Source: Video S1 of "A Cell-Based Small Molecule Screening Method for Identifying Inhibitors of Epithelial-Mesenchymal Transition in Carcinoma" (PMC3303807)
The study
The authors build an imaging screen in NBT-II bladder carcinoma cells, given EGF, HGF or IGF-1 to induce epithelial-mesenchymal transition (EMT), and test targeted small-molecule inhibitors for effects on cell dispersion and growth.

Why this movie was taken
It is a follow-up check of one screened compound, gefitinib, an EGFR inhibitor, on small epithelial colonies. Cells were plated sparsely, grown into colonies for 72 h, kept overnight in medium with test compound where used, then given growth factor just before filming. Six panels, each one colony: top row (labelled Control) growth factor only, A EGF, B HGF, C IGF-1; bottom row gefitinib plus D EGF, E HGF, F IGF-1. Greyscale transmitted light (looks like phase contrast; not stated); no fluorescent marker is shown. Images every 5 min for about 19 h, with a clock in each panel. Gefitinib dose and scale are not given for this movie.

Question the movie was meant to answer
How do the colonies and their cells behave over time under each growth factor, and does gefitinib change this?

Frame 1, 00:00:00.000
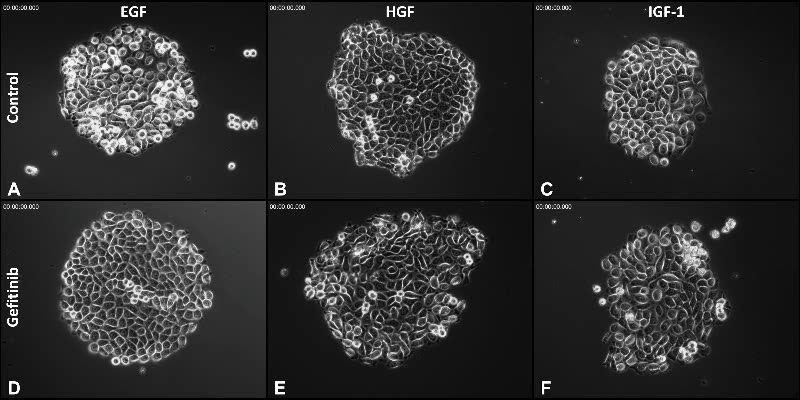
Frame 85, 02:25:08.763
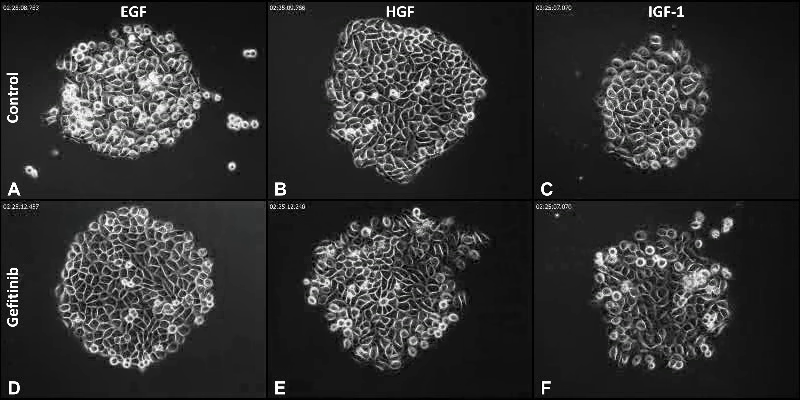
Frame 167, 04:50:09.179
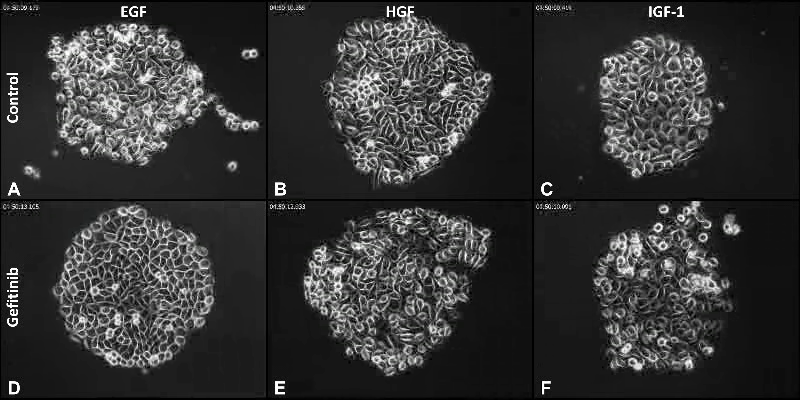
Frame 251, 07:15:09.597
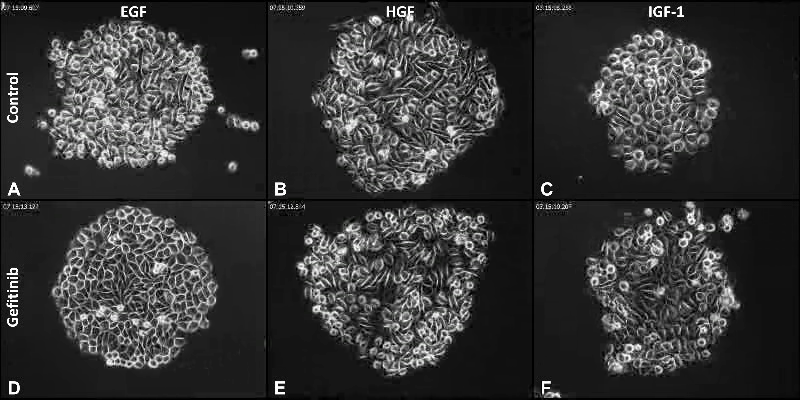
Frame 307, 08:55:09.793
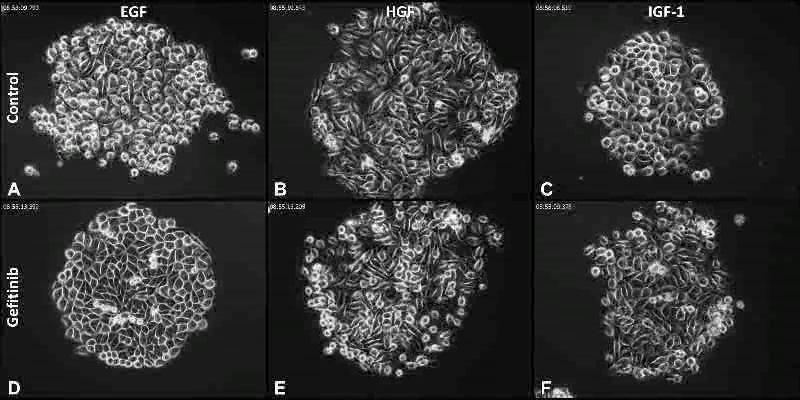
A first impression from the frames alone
IGF-1 control colony becomes more tightly tiled with time, opposite to an EMT course. Seen: in the first hours the cells look rounded, separately outlined and loosely packed, the rim strays and the pattern rearranges quickly. From about frame 350-400 onward more of the colony is tiled by polygonal cells with shared borders, and by the end the rim is rounder and the sheet is tight although its area has about doubled. The notes call the colony cohesive throughout but do not state this direction of change. Inference: the early loosening may be transient, with epithelial packing restored as IGF-1R signalling adapts, ligand is used up or cell number rises. This differs from the progressive loosening under HGF and EGF.

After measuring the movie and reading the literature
IGF-1 colony grows but does not tighten
In none of three cancer-cell colonies given IGF-1 did the cells end up measurably more tightly packed after 19 hours, and the apparent calming of the colony in question mostly reflects a growing colony having proportionally more slow interior.

What could not be tested comes first: there is no unstimulated colony in the films opened, no junction marker, and single cells were not tracked, so neighbour exchange was judged only from local motion.

The proposal was that the IGF-1 colony starts loose and becomes a tighter epithelium. Of three distinct IGF-1 colonies, none ends more tightly packed than it began. In the colony in question, the first frame, just after IGF-1 was added, already shows most cells as polygons with shared borders. Later frames show a larger colony with patches of polygons, many separately outlined cells, and an internal gap. The middle of the film has more bright, round cells, so a reader comparing middle with end could see tightening.

Cell shape index stays at 3.78-3.81, blurred or not within 0.05, while the same measure climbs from 3.74 to 4.17 under HGF in the same file. Area and segmented cell number roughly double. Away from the halo at the edge, cells per area fall about 12%, from 12.8 to 11.3 per 1000 pixels. The outline is no rounder.

Some measurements lean the reader's way. Interior density dips to 11.1 and rebounds to 11.7 before slipping back, about one standard deviation. Whole-colony density rises slightly, and average motion falls by about a quarter. But rim cells move about twice as far as interior cells, and as the colony grows the interior supplies three times as many measurements. Inside there is no overall trend; at the rim the decline is weak. The calming is thus largely geometry. Whether any remainder has a biological cause is untested.

The other two colonies do not support the claim: one keeps its density and shape, the other loosens, and in both the outline becomes less compact and motion rises for most of the film before falling in the last part. Five movies were opened, but they share control panels and give only these two new colonies.

The source paper describes no time course of packing. Its spotted-colony assay scores IGF-1 as a disperser with strong cell growth, and its 24 h blot legend reports reduced E-cadherin. The nearest paper opened reports IGF-I strengthening E-cadherin adhesion in MCF-7/6 cells within minutes, a different cell, assay and timescale.

Cells are only about ten pixels wide, sharpness declines and compression is uneven, so a subtle junctional change cannot be excluded. Visible net tightening is not there.

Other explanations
(a) Transient loosening, then re-packing as IGF-1R adapts or ligand is used up: about 6%. For: mid-film density dip and about 5% rebound, more round cells mid-film, weak rim slowing. Against: rebound lost by the end, flat shape index, no end state tighter than the start in 0 of 3 colonies; no ligand or receptor test exists.
(b) Crowding or jamming: about 3%. For: cell number doubles. Against: interior density falls and inner motion has no trend.
(c) Focus or compression hides or creates a change: about 15% as a contributor (overlaps the others). For: sharpness falls 1.24 to 0.87, late frames are blocky. Against: blurred analysis gives the same flat shape index, and the HGF panel of the same file still shows its change.
(d) IGF-1 directly strengthens E-cadherin adhesion, as in MCF-7/6 (PMC1968539): about 3%. Against: Figure S2C's legend reports reduced E-cadherin with IGF-1 in NBT-II at 24 h, and MCF-7/6 cells responded in 5-10 min.

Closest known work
Nearest opened: PMC1968539 (passages). IGF-I makes MCF-7/6 cells aggregate through E-cadherin in 5-10 min and inhibits invasion. Same ligand and the pro-adhesive direction proposed; differs in cell type, suspension assay and timing, and no such gain is seen here. 
PMC3303807 (source, opened in parts): same cells and ligand; endpoint dispersion only. 
PMC2375255 (abstract only): CAL 29 bladder cells scatter with EGF/TGF-alpha and this reverses after growth factor removal; here the film has no washout. 
PMC3538754 (abstract only): MCF7 scattering by heregulin, junctions reassembling after a p38 inhibitor. 
Left as new: nothing claimed. No paper on spontaneous re-tightening of NBT-II colonies in IGF-1 was found, but the effect itself was not confirmed.

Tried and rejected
Single-step displacement suggested a twofold slowing (1.35-1.84 to 0.83 px); duplicates (about one in five kept-frame steps in panel C) and one-pixel rounding make it unreliable, so a fixed 6-frame lag was used, then a rim/interior split. An earlier statement that density is constant rested on whole-colony area, which includes a halo; the interior measure replaces it and shows a fall of about 12%. Border line ends rise (3.0 to 4.05 per 100 px) but also rise in static panel D (2.0 to 3.2) as sharpness falls, so they are not evidence of loosening. S7 panel C repeats the slowing (4.44 to 3.37) but is the same colony. The first motion script gave no output.

